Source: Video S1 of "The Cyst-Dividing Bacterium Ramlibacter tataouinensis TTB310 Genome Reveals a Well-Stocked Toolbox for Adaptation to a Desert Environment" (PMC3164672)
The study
The authors sequence and annotate the genome of strain TTB310, a betaproteobacterium isolated from sand on a meteorite fragment buried in semi-arid soil in South Tunisia. Pure cultures contain two cell forms, known from earlier work: spherical "cyst-like" cells (about 800 nm in diameter), embedded in thick extracellular polymeric substances, and thin motile rods (about 240 nm in diameter). The strain has no flagellar genes.

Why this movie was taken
It supports the authors' description of the cell cycle and their discussion of cell division and cell shape genes. It is live optical imaging of the type strain TTB310, in greyscale, in a single panel; no fluorescent marker is mentioned. The imaging conditions are in a supplementary text not available here, so the optics (it looks like phase contrast), medium, frame interval and total duration are unknown. No clock or scale bar is visible in the two frames seen. The file has 80 frames.

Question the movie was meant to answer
How do individual spherical and rod-shaped cells behave over time, in shape, number and position?

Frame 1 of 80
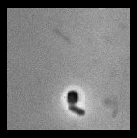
Ramlibacter tataouinensis lives as two interconvertible forms: a spherical, cyst-like cell wrapped in extracellular polymer, and a thin rod that moves. In earlier work both forms appear in pure culture. The sphere is probably the form suited to sitting out dry periods in desert soil, and the rod the one that disperses when water is available. With no flagellar genes, any rod movement must rely on another mechanism, such as type IV pili or gliding, which a single frame cannot test. Switching form should require the cell to redirect wall synthesis between lengthwise extension and septum formation, so following individual cells can show which form divides and which gives rise to the other.

At the start, one broad, dense cell, slightly longer than wide, lies against a rod about half its width. The broad cell is the darker of the two, as expected for a thicker, denser body. The rod meets one end of it at an angle through a paler junction; it may be a daughter still attached, a cell changing form, or simply a neighbour in contact. The bright surround is probably mostly a phase halo, so it does not demonstrate a polymer coat. Fainter elongated shapes nearby may be out-of-focus rods. Growth, division and motility remain to be seen.

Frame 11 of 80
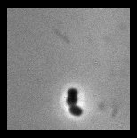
The rod is converting toward a stouter form while the broad body gains length, so cell shape is changing in both. The rod shortens by about a fifth, widens by roughly half and darkens, ending as a stout oval. Most of this happens in the first four frames; its area and darkness then keep rising slowly. Because it widens far more than it shortens, it is probably gaining volume as well as changing shape. Its wall synthesis has probably lost the constraint, MreB-guided in many rod-shaped bacteria, that keeps a rod thin. Tilting or a focus shift could contribute to the fast early part, but the continuing slow gain favours real rounding.

The broad body's dense outline lengthens by roughly 40% at nearly constant width, but almost all of this comes by frame 5 and then it stops. A faint waist now marks off two short compartments. Growth that halts so abruptly is unlikely to be the whole story; a lower compartment, paler at the start, has probably come into line or into focus, so the body may already be two rounded cells pressed together. The spherical form of this strain is known to divide without first becoming a rod (PMC6848086), which would give such a pair. The two bodies remain in contact and neither travels, so the rod shows no motility here.

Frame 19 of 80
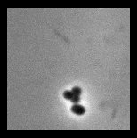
The broad body abruptly opens into a cluster of three rounded lobes, so its compartments were probably already separate cells that now shift apart. It holds its blunt, rectangular outline almost unchanged through most of the interval, then rearranges between consecutive frames. Growth and septation would normally be gradual, so a sudden mechanical release is more likely: strain building between compartments until a shared wall or polymer link gives way. Three lobes are one more than the two compartments seen before, and they cover more area than the rectangle did, which suggests that a cell hidden in depth has rolled into view. Two lobes still look broadly joined, so their separation may be incomplete.

The former rod darkens and fattens a little more, supporting real rounding, and moves slightly away from the cluster as a pale gap opens between them. The faint neighbours stay put, so the field did not shift. This small displacement looks like passive pushing, not motility.

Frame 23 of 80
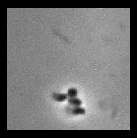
The cluster is breaking up into separate cells, and some of them are taking on a rod-like shape. The side lobe lengthens steadily into a short rod whose outer end turns pale, probably because it tilts out of focus. Part of that lengthening may therefore be a cell swinging into view rather than growth. The two broadly joined lobes narrow between them and end as a round cell and a slanted oval, which supports incomplete separation earlier.

The former rod first lengthens and develops a slight waist, then abruptly becomes a narrower dark body with a faint grey one beside its inner end. It has probably divided, with one daughter tipping out of the focal plane; rolling of a single cell or a focus change, suggested by the weaker halo, could mimic this. Its earlier rounding now looks more like growth before division than commitment to a resting cyst. The cells only spread locally, which does not yet establish active motility.

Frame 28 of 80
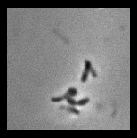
The cluster is now producing thin rods, and some rods are probably starting to disperse. The middle oval stretches steadily into a narrow rod, then bends sharply at a thin joint into two short rods, as expected when daughters divide but stay hinged at their poles; the outer one is the stouter. The side cell also ends thinner and more rod-like, so the rod shape I partly attributed to tilt now looks largely real. The former rod, which had fattened, thins as well: it pales, then reappears as a slender slanting body with a faint tail, though tilt probably exaggerates this. Wall synthesis in these cells probably favours length over width. The round cell next to them barely changes, so the two forms coexist within one cluster.

A faint, thin curved shape rises from the side cell's outer end, then is gone as a V-shaped pair of rods appears several cell widths away. They may be the same cells, released and moved between frames, but arrival from above the focal plane is equally possible. Faint neighbours stay put, arguing against field drift; pili-driven movement or passive release both remain open.

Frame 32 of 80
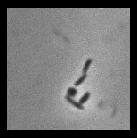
The rods are both dividing and leaving, while the round cell stays put. The longer arm of the V, now alone, elongates by roughly a quarter and pinches progressively at its middle, ending as two tapered cells bent at a thin neck. This gradual narrowing fits septation, probably driven by an FtsZ-based machinery, with the last wall link acting as a hinge. Rods therefore appear able to divide as rods here, although separation is not yet complete.

The V's thinner arm vanishes first. Later, the side rod, after looking longer and curved, and the slender lower rod both disappear in a single step. Their abrupt loss, with the round cell and faint neighbours in place, makes a general focus shift unlikely and fits detachment of mobile rods; active motility or Brownian escape out of focus could do this. The middle cell thins and extends past its joint as its partner pivots upward, so remaining rods are still loosely attached.

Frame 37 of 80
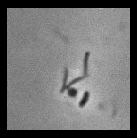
The hinged pair is turning into long, thin rods without completing separation. Over the interval the outer cell lengthens by roughly half and the inner one by more, while both become narrower and paler, as thinner bodies should. Wall synthesis is therefore probably confined to the sidewalls, and slimming means length outpaces any gain in volume. The pair bends further at its joint, so a flexible link still holds the poles. The inner rod extends until its tip reaches the round cell and overlaps another rod.

That other rod appears beside the round cell just as the curved rod beneath it vanishes. Their similar length and thinness suggest one cell that detached and relocated in a single step, although exchange with a rod from out of focus is possible. It then only pivots slightly, so any movement is episodic; pili-driven twitching or passive release could explain it. Its stout former neighbour stays and grows, lengthening by nearly a fifth over the last three steps at almost constant width, while the round cell keeps its size. Mobility therefore appears to track with thinness, and growth does not require moving away.

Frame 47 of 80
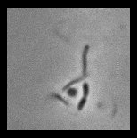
The stout cell is now committed to division, while thin rods come and go around it. It lengthens steadily by roughly three quarters without slimming along its halves, then narrows and bends near its middle over the last few frames, as expected of septation with the daughters still joined. It was therefore growing toward division as a rod, not settling into a cyst. The hinged pair keeps lengthening, the outer cell by about a quarter, and its joint still holds. The round cell keeps its size and shape, so it is probably not growing.

The rod beside the round cell stays for several frames, then vanishes. Single thin rods then appear far from the cluster, touching the hinge, and finally beside the round cell; between these, a compact dark body with a pale centre shows for one frame, probably a curled rod or one standing on end. One hopping cell could explain this, but another rod passed through while the first was still in place, so my earlier link between a vanished and an arriving rod is less secure. Rods relocate far faster than cells grow, while their neighbours stay put; this favours intermittent motility, perhaps pili-driven, although drifting loose cells remain possible.

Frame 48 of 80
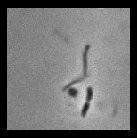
The stout cell's daughters have probably just passed a late step of division, when the wall joining them gives way. The bent, narrowed waist becomes a sharp, pale notch between two dark bodies of similar length, although they still touch and may stay linked. Within this single step the pair also straightens, shifts by about a third of a daughter's length away from the round cell and the hinge, and spans roughly 10% more length. The cell had been gaining about 6% per frame, so growth can supply part of this extra length but not the sudden shift; release of strain at the septum, or a tilted daughter settling flat, explains that better. The outer daughter looking slimmer and the inner one broader also fits rolling or tilting rather than wall remodelling.

The thin rod beside the round cell vanishes and no matching rod appears elsewhere, so it has probably left the focal plane. The hinged pair holds its joint and the round cell stays in place, its slightly more angular edge too small a change to count as growth. The loss is therefore local, but active motility and passive detachment both remain possible.

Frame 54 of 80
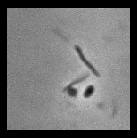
The stout cell's division is now complete, and its daughters take different paths: one leaves and one rounds up. They separate with a clear gap, then the outer daughter vanishes in a single step. The inner one stays near the round cell, shortening by roughly 15% and widening by about a third into a dark, tapered oval. This steady change suggests loss of rod-shaping wall synthesis and a move toward the spherical form, though settling from a tilt could contribute.

Long, thin, curved rods briefly cross the area away from the cluster, smeared as if moving during exposure, while its cells stay put. This strengthens the case for active motility over bulk flow, without identifying the mechanism.

The hinged pair also comes apart: the outer rod swings abruptly and its end now lies beyond the inner rod, which remains. If it is the same cell, its new narrowings suggest another division is under way; replacement by an arriving rod is possible. The round cell is unchanged.

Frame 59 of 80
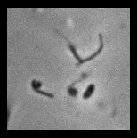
The long constricted rod completes division, and one daughter stays while the other probably leaves. The rod first pivots and lengthens slightly, then in a single step only its outer half remains, consistent with the mid-cell septum giving way. Two rods of similar length appear nearby in that step; either could be the lost daughter.

Thin rods then appear and vanish far faster than growth allows, while the anchored cells stay put. This again favours active motility over flow. One curved rod ends up touching the remaining daughter. A dark, lobed body with a thin rod attached also arrives beside the cluster; it may be a rounded cell carried along with a rod, or a rod folded or partly end-on.

The dark oval lengthens by roughly 15–20% without widening, so its earlier rounding now looks like a brief post-division state rather than commitment to a cyst. The round cell is unchanged; the rod above it fades, probably by tilting or leaving focus.

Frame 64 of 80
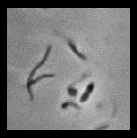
The dark oval has gone straight into another division cycle while motile rods keep passing through. It lengthens steadily by roughly a third at nearly constant width, then shows a waist near its middle, as expected of a forming septum. This strengthens the view that its earlier rounding was a short post-division phase, and it shows that a stout cell can grow and begin dividing without first becoming a thin rod. Its round neighbour still neither grows nor changes shape, so the two cells differ in activity despite sharing the same surroundings.

The anchored rod daughter, freed of its curved companion, bends at a narrow middle and lengthens slightly, probably also approaching division.

The lobed body and curved rod leave in a single step, so neither contact was lasting. Kinked rods then come and go, ending with several crossing or joined rods and a dark-ended rod beneath the round cell. The kinks suggest still-linked daughters moving together; the dark end could be a rounded partner or a rod tipped on end.

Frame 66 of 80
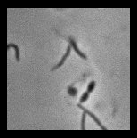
The stout cell is finishing its septum while motile rods turn over around it. Its waist deepens over both steps into a sharp constriction, leaving two tapered halves still joined and an overall length up by roughly 10%. Narrowing that continues in one direction confirms the division I inferred from the earlier waist. An FtsZ-type ring is probably drawing new wall inward, with the daughters' poles forming at the constriction.

The crossing rods and the dark-ended rod beneath the round cell all disappear in a single step, so that dark end belonged to a mobile body, not a settled sphere. One rod then arrives below the stout cell and holds its place while a longer, kinked rod comes to cross or touch it. Another rod meets the anchored rod's far end. Neighbouring rods can therefore pause and move independently, which argues against bulk flow; transient pole attachment, perhaps through pili, would fit but is untested. The round cell remains unchanged.

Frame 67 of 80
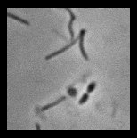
The stout cell's daughters are nearly separated, while the anchored rod appears to be held by only one pole. The stout cell's constriction becomes a paler, narrower neck and its halves sit slightly out of line, yet total length barely changes. Septation is therefore probably almost complete, with a small wall link still acting as a hinge.

The anchored rod swings by roughly 25° about its cluster-facing end, which stays nearly fixed while the other end moves. That suggests polar adhesion, perhaps through a pilus or polymer, although a replacement rod in the same place cannot be excluded. Its newly dark free end may be tipped toward the viewer.

Both rods below the stout cell vanish, and another now points its end at the round cell without clearly touching it. A kinked rod meets a longer rod beside the anchored one, probably a passing contact between mobile cells. The round cell is unchanged, so this turnover again looks local rather than flow-driven.

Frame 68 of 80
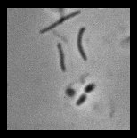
The stout cell's daughters now pivot on their last connection. The outer daughter turns by roughly 20–30° while the inner one keeps its orientation, so the pair bends where their tapered poles meet. The neck is paler and almost gone, but the poles still touch or nearly touch. Septation is therefore probably complete or nearly so, leaving a wall remnant or sticky polymer as the hinge. The round cell and the faint neighbours shift slightly together, so that part of the pair's displacement is not cell movement.

The anchored rod loses its dark free end and shows a longer, smoothly curved body, which supports my reading that the end was tipped toward the viewer. It looks about 8% longer in this step, only a little more than the roughly 5% it has been gaining per frame, so it is mainly growing, with some settling added. Its cluster-facing pole again holds position.

The kinked rod, its partner and the rod pointing at the round cell are all gone. A short rod and a much longer one, darkest where it crosses another, now occupy the area beyond the cluster, so contacts among mobile rods remain brief.

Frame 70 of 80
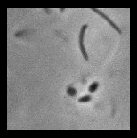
The stout cell's division is now complete: its last pole-to-pole link gives way and the daughters part. A thin grey bridge still joins or nearly joins them one step on; then a clear gap opens as they turn in opposite directions. The inner daughter swings by about 30° in total with its outer pole held beside the round cell, so its newly formed pole moves away from its sister. Probably the wall remnant or polymer hinge fails and the anchored old pole acts as a pivot. Both daughters remain stout ovals, and the round cell is unchanged.

The anchored curved rod stays and looks slightly longer and straighter; growth or further settling would fit. Around it, the short and long rods leave at once. A rod at the field's edge reaches further in along its own axis, then withdraws, if it is one cell. Such a reversal would fit pili-driven twitching but does not prove it. A new long rod enters opposite, and a dark-ended, fading body is probably a tilted rod.

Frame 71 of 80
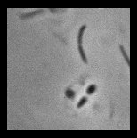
The freshly separated daughters stay close without rejoining, and the inner one is only loosely held. It swings back by roughly 35–40°, so its long axis again points toward its sister across a clear pale gap. A soft polymer tether or confined Brownian turning could keep them close; a rigid wall link is unlikely. Its outer pole moves away from the round cell, which weakens my idea that this pole was a fixed anchor. The outer daughter looks slightly shorter and rounder, but one step is too fast for wall remodelling, so tilting is more likely. The round cell, anchored curved rod and faint neighbours shift slightly together, so that common displacement is not cell movement.

The curved rod keeps its shape, with a faint narrowing near its middle that may be an early septum. The long rod opposite is gone, and one now leaving at the field's edge may be that cell. A thicker-looking, blurred rod replaces the dark-ended body, perhaps the same cell settling flatter, or another arriving.

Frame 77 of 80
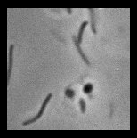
The stout cell's daughters now diverge in form, while the anchored rod divides. The outer daughter widens by roughly a fifth while its length holds, so within a few steps it becomes a compact, nearly round and darker body. A cell tipping on end would lose length and keep its width, so widening at constant length favours real rounding with some gain in volume, and gives it more weight than I allowed at its first step. Its wall growth is probably no longer confined to the long axis. Its sister keeps its length but pales and slims in a single step, then pivots away; so abrupt a change fits tilting or lifting out of focus better than wall growth. Since an earlier rounding proved temporary, commitment to a cyst remains unproven.

The curved rod's faint mid-cell narrowing becomes a sharp notch, confirming the septum I suspected. Its daughters bend apart, then their new poles slip side by side. The daughter nearer the cluster lengthens by roughly 40–50% and thins, its new pole pushing past its sister's. Continued elongation against a lateral contact would explain this.

Mobile rods still turn over, including a U-shaped cell or hinged pair that shows how sharply they can bend. The older round cell is unchanged.

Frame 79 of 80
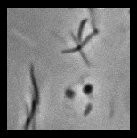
Motile rods are piling up on the dividing pair, while the rounded cells keep out of this traffic. A rod first lies beside the anchored daughters; one step later a rod spans their junction at a new angle, its far end meeting another rod's tip. The dark spot follows each crossing, so it is probably two thin bodies stacked, and the star shape is a set of overlapping cells, not one branching cell. Several long rods also align and overlap where the kinked rod had been, after a smeared body passes through. Pole contacts through pili or sticky polymer could make such meetings pause, though chance crossings would look alike.

The slim oval daughter moves off by about half its own length in one step, farther from its sister. It swings by roughly 25°, then about 60° back, without lengthening. It is probably only loosely tethered, or free and jostled in place, and it shows no sign of growth. Its sister stays compact and the older round cell is unchanged, consistent with a sessile rounded state.

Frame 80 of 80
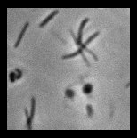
Motile rods now gather more densely at the dividing pair, and the gathering outlasts one step. Most arms of the star persist, a curved one joins, and the single dark spot spreads into several along the junction. Several poles or overlaps therefore probably meet there, so sticky poles, perhaps bearing pili or polymer, fit better than one chance crossing. The outside rod that touched an arm's tip has left.

Elsewhere the long aligned rods are reduced to a forked pair, while two straight rods appear apart from the cluster; they could be the departed cells or newcomers. A dense curled body also arrives, either a sharply bent rod or a rod carrying a rounded partner.

The slim oval swings back by roughly 35–40° without clear growth, supporting a loose tether. Its compact sister and the older round cell stay unchanged. Across the movie, stout cells and rods divide and thin rods relocate, but lasting conversion to a cyst remains unproven.

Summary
*R. tataouinensis* switches between compact and rod forms, probably by shifting wall synthesis between lengthwise extension and septum formation. With no clock, I give times as frames. A dense broad body, lengthening only until about frame 5, lay against a rod that fattened and darkened (1–18). The broad body opened abruptly into rounded lobes (19), which resolved into a persistent round cell and shape-changing cells. Some became thin rods that divided, stayed hinged at their poles, or vanished (23–37); the body of the first rod also thinned, and was lost by 32. A stout cell, one half of the rod formed by the cluster's middle lobe (28), nearly doubled in length (34–47) and divided by 49. One daughter left, while the other shortened and widened, then regrew and constricted (50–68), separating by 70. One of its daughters then widened into a nearly round body (71–80). An anchored rod doubled in length (58–72) and divided by 77. From about 28, and more often after 50, thin rods came and went between frames while neighbours stayed put, suggesting motility without flagella. By 79–80, rods met in a star at the divided pair.

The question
The movie answers the question partly. Compact cells stay local; some grow and divide, and their descendants can be compact or rod-shaped (19–32, 49–80). The early broad body probably gave both a round cell and rods, but its opening is too abrupt to trace every descendant. Stout cells and rods lengthen at similar rates, doubling in about 13–14 frames, and the stout line took about 20 frames from one division to the next. Rods divide as rods (28–32, 57, 71–77), whereas the persistent round cell neither visibly grows nor divides (23–80). That cell is about 2.6 times as wide as the thin rods, near the roughly threefold ratio known for the two forms. Division of both forms, and rods arising from cysts, are known in this strain (PMC6848086). Cell number in view rises through division and probably immigration. Rounding of a daughter is visible (71–80), but conversion to a mature cyst is not shown. Jumps between frames prevent rod tracking and leave the motility mechanism unknown.

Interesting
1. Rods gather at the junction of a divided pair (78–80). Their poles may be sticky through pili or polymer. Confidence is low to moderate, since only three frames show it and chance crossings remain possible. Faster imaging, polymer-binding lectins and *pilA* or *pilT* mutants could test this.

2. The persistent round cell does not grow while its neighbour divides repeatedly, and its contrast falls gradually, by roughly 15%, between about 28 and 67. It could be dormant or dying. Confidence is high for the lack of visible growth but low for the cause, because focus could explain the fading. Viability dyes, a growth reporter and longer imaging after a change of conditions would help.

3. Sister cells take different paths: one leaves while one stays (50), or one widens into a round body while the other remains a slim oval (71–80). Each stout daughter that could be followed in place widened soon after division, and the first of them then elongated again, so rounding may be a normal post-division phase rather than cyst commitment. Division may also bias daughter fate, perhaps through old and new poles. Confidence is low with so few divisions and possible tilting. Lineage tracking of many cells, with three-dimensional imaging and fluorescent wall precursors, could test it.

